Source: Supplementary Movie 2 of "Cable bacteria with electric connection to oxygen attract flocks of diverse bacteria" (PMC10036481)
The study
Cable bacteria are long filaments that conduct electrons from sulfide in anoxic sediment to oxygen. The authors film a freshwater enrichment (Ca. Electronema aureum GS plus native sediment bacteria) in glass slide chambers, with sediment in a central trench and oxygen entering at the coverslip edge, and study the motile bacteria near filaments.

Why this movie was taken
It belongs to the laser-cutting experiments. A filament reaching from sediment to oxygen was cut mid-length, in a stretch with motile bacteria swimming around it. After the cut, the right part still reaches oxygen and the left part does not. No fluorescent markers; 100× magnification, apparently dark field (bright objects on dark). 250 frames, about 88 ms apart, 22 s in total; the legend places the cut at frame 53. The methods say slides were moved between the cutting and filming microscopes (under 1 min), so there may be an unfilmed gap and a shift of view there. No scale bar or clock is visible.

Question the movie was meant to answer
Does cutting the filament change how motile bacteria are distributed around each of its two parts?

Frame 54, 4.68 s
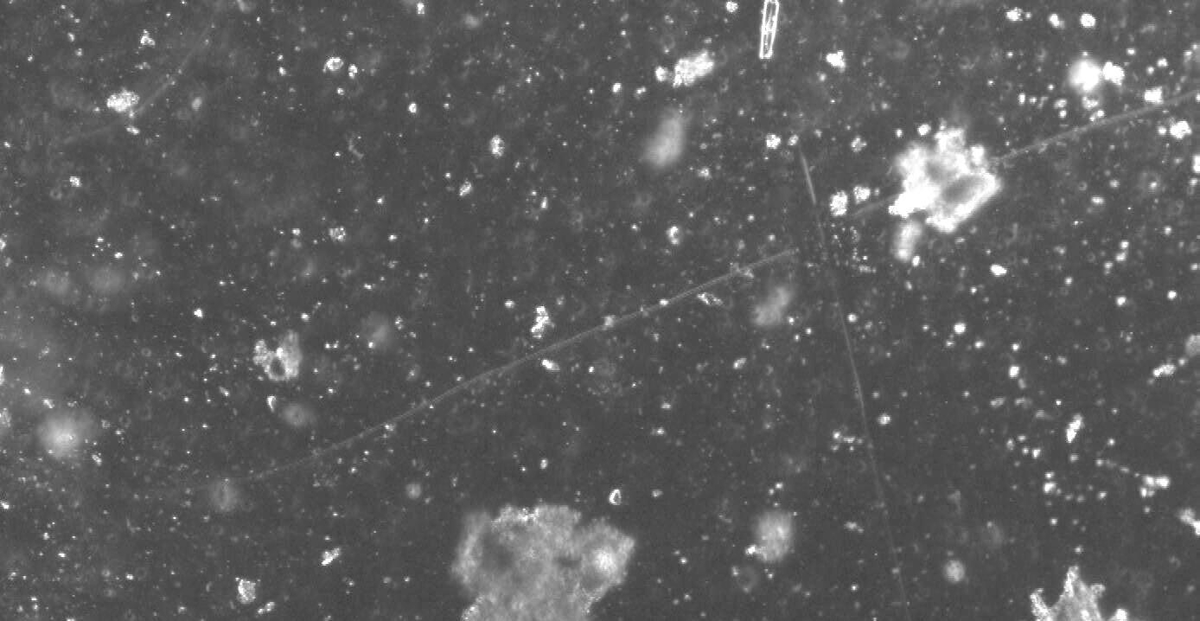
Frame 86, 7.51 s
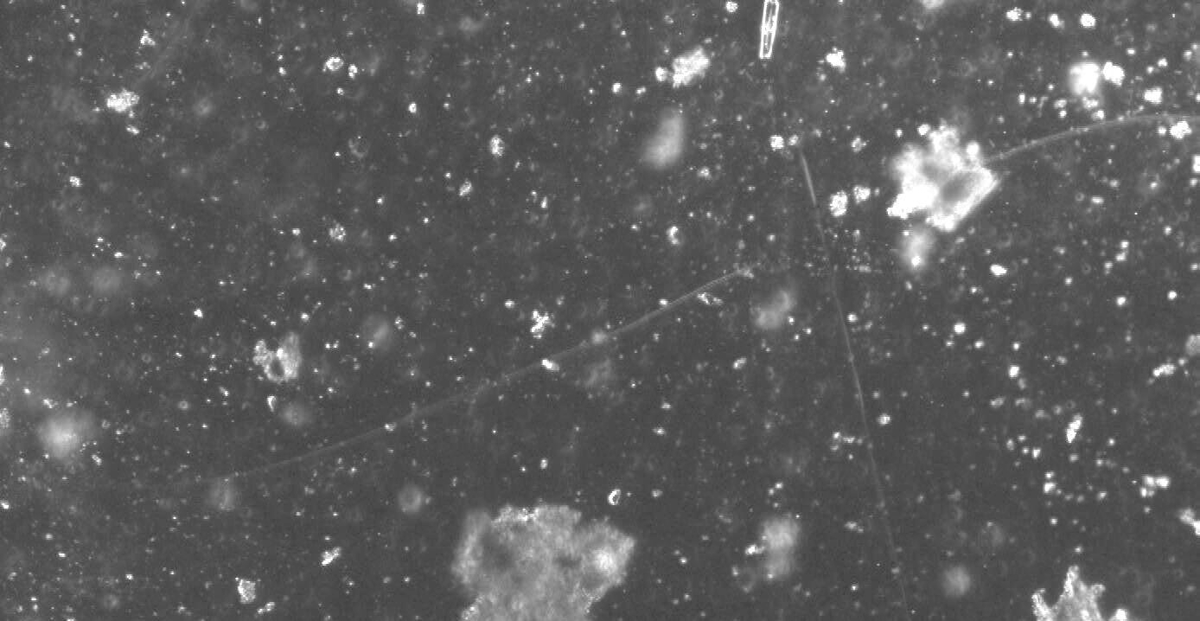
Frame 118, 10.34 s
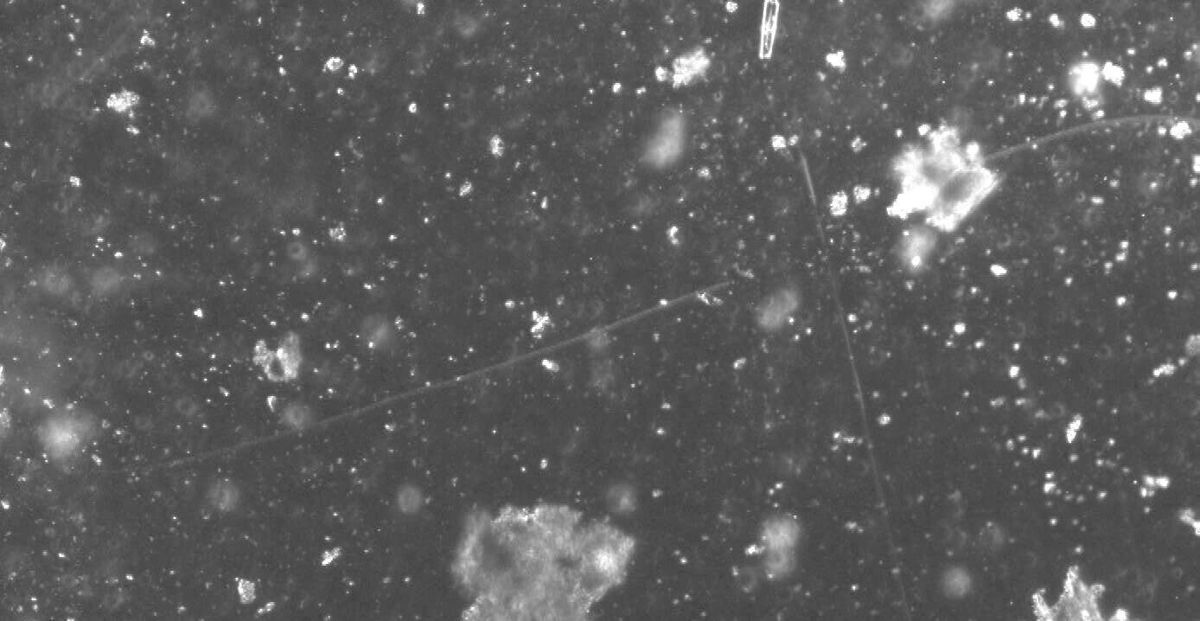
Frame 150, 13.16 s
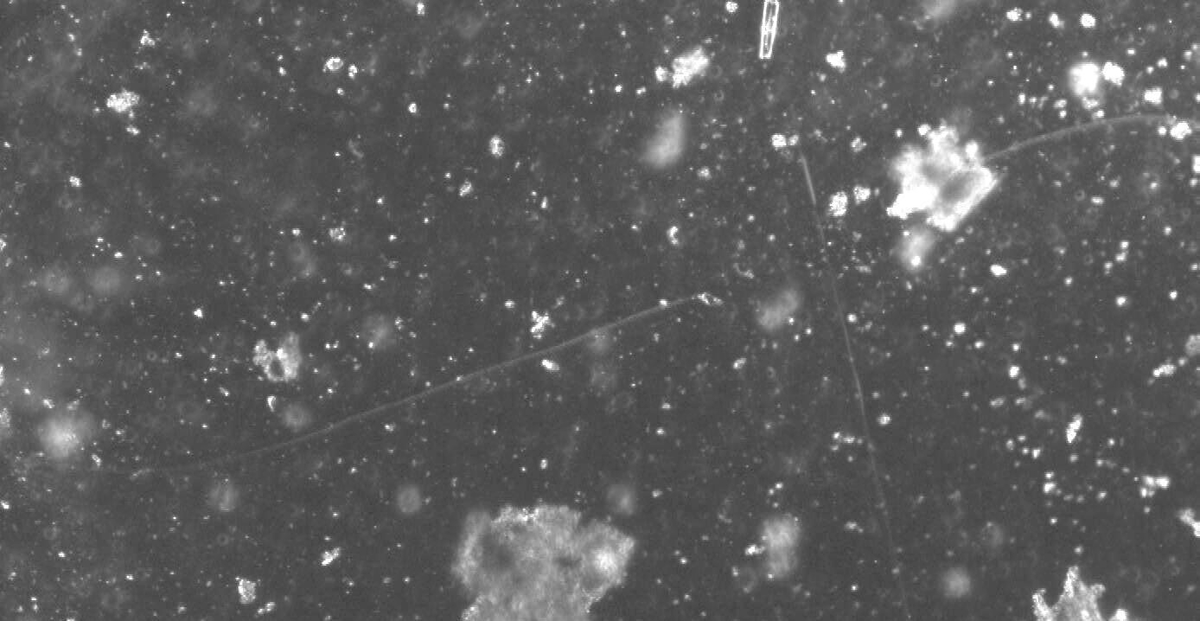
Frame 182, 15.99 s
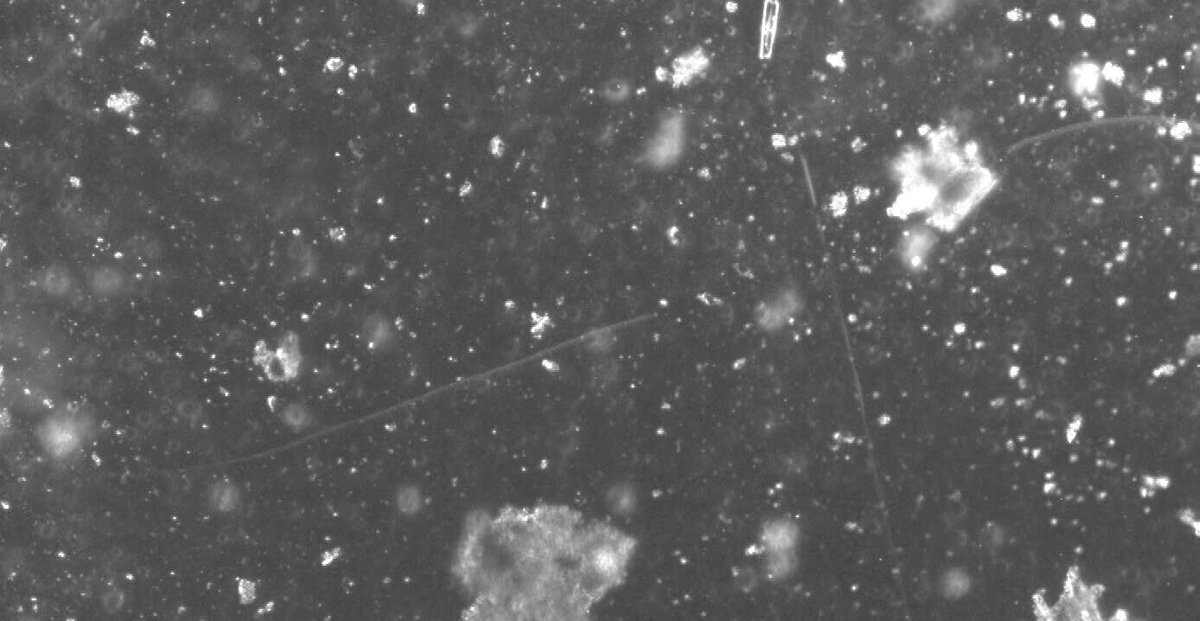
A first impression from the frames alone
The two halves of one cut cable bacterium slide apart along their own axes without slowing. Seen: the sediment-side end withdraws through the whole post-cut film while nearby grains stay fixed. The oxygen-side end shortens toward the aggregate, reappears on its far side at about 15 s and keeps receding toward oxygen. Speeds are similar and do not decay, unlike elastic recoil. Established: cable bacteria glide. Inference: each half may move under its own power away from the damage. Alternatively, opposed gliding forces may already exist along an intact filament and be released by the cut. Directed retreat of both halves is not part of the background question, and would mean that motility does not need an electron path to oxygen, at least for tens of seconds.

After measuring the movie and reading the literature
Cut cable bacterium's halves both slide away
In one film of one laser cut, both severed ends of a living electric "cable" bacterium moved away from the cut at similar speed for 17 seconds without slowing; whether the pieces crawled or were pulled was not tested.

This is one cut of one filament. No killed filament, second cut or view of the far ends exists in the material, so the cause of the movement is untested. What can be checked is whether the two pieces really move apart.

They do: 2 of 2 ends. The view is steady to 0.1 pixel and free particles do not drift. The sediment-side end retreats about 205 pixels in x, at 1.24 px/frame along its axis, and does not slow (1.21, then 1.25). The oxygen-side end withdraws behind the aggregate, emerges near frame 171 and continues at 1.32 px/frame, speeding up from 1.13 to 1.48. Texture on the left piece moves with its end in several windows (0.8-1.1 px/frame in x), though windows crossed by a blurred blob or fixed grains read less. The right body was not measured.

Some measurements complicate the picture. The left end may have started slowly, at about 0.3 px/frame to frame 66, though grains blur that estimate. Both pieces bowed sideways by 10-20 pixels early on, so the motion is not purely axial. If Movie S1's calibration carries over, the speed is about 6 µm/s, some four times that of the uncut sliding filament there. No axial motion was detected before the cut, but swimmers make that test weak.

Simple viscous recoil should start fast and slow down, which is not seen. I therefore slightly prefer active traction in opposite directions on the two sides, about 45%. Passive release, with tangles or adhesion setting the pace, is nearly as likely, about 38%: the displacement would be only a few percent of a millimetre-long filament. Onset at the cut is probable, since both ends extrapolate back to the burnt spot within a few seconds and the flock was still thinning, but an unfilmed gap remains.

The paper partly reports the movement: its Fig. 2 legend says the cable moves more after the cut, as if starting oxygen chemotaxis. It does not describe both ends retreating, and here the left piece moves away from the oxygen side. The nearest paper I opened, PMC12449579, shows separate filaments that meet end to end and part in opposite directions, and gliding of filaments that do not bridge to oxygen. Opposed propulsion within a filament has been modelled for cyanobacteria. What remains new is a single example of both ends of one severed filament retreating at similar, non-decaying speed. The original motility paper could not be opened, so even that is provisional.

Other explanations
1) Passive release of stored tension, or reeling in by sediment or oxygen-edge tangles, ~38%. For: two opposite directions, similar speeds, speed above Movie S1; ~90 µm is only 2-4% of an assumed 2-4 mm filament. Against: simple viscous recoil should decelerate and does not; bowing implies local slack. Constant-speed pulling against adhesion stays open.
2) Disturbance from slide transfer or laser (relaxing coverslip, bubble, local flow), ~10%. For: slide was handled; sideways shifts occur in frames 54-68. Against: no particle drift; steady motion for 17 s; opposite directions.
3) Ordinary gliding that happens to point both ways, or each piece seeking its own redox front, ~5%. For: the paper suggests oxygen chemotaxis in moving cut filaments. Against: the left piece moves away from the oxygen side.
4) Optical artefact (defocus, tip fading or degradation), ~2%. Against: sharp tip in the kymographs and texture moving with it in several windows.

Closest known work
Nearest opened: PMC12449579 (passages): separate cable bacterium filaments meet end to end and separate again by moving in opposite directions, one gliding back to the sediment; filaments that do not bridge to oxygen also glide. Same: end-to-end parting and motility without a full bridge. Differs: separate filaments, contacts of seconds to minutes, no cut.
PMC10036481 (source, opened): more movement of the cut-off part after the cut; no two-sided retreat or speeds.
PMC12286601 (opened, passages): gliding cyanobacteria; its model has cells with opposing propulsive forces when coordination is weak. Different organism, no cut in the passages read.
PMC11178357 (opened, passages): gliding cyanobacteria buckle against obstacles; relevant to bowing only.
PMC9998039 (opened, passages): cutting disperses flocks; filament retreat not described there.
PMC7875522: not in the open collection. The original cable bacteria motility paper (ref. 17) was not found, so published speeds were not checked.
Left as new: one example of both ends of one severed filament retreating at similar, non-decaying speed. No such report in searches 10, 11, 22, 23, 26, 27, 34, 35.

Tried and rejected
Stage drift, duplicated frames and bulk flow rejected. Tip fading or defocus rejected for the left piece by moving texture in several windows; not tested for the right. Automatic ridge tracing was unreliable in the far-left and hidden right segments. Pre-cut axial test weak. Flock decay as a clock weak: not monotonic. Flock width as a scale check only roughly consistent. The first reader's conclusion that motility needs no electron path to oxygen is not shown here, as the cause may be passive, and gliding of filaments without a bridge is already in print.

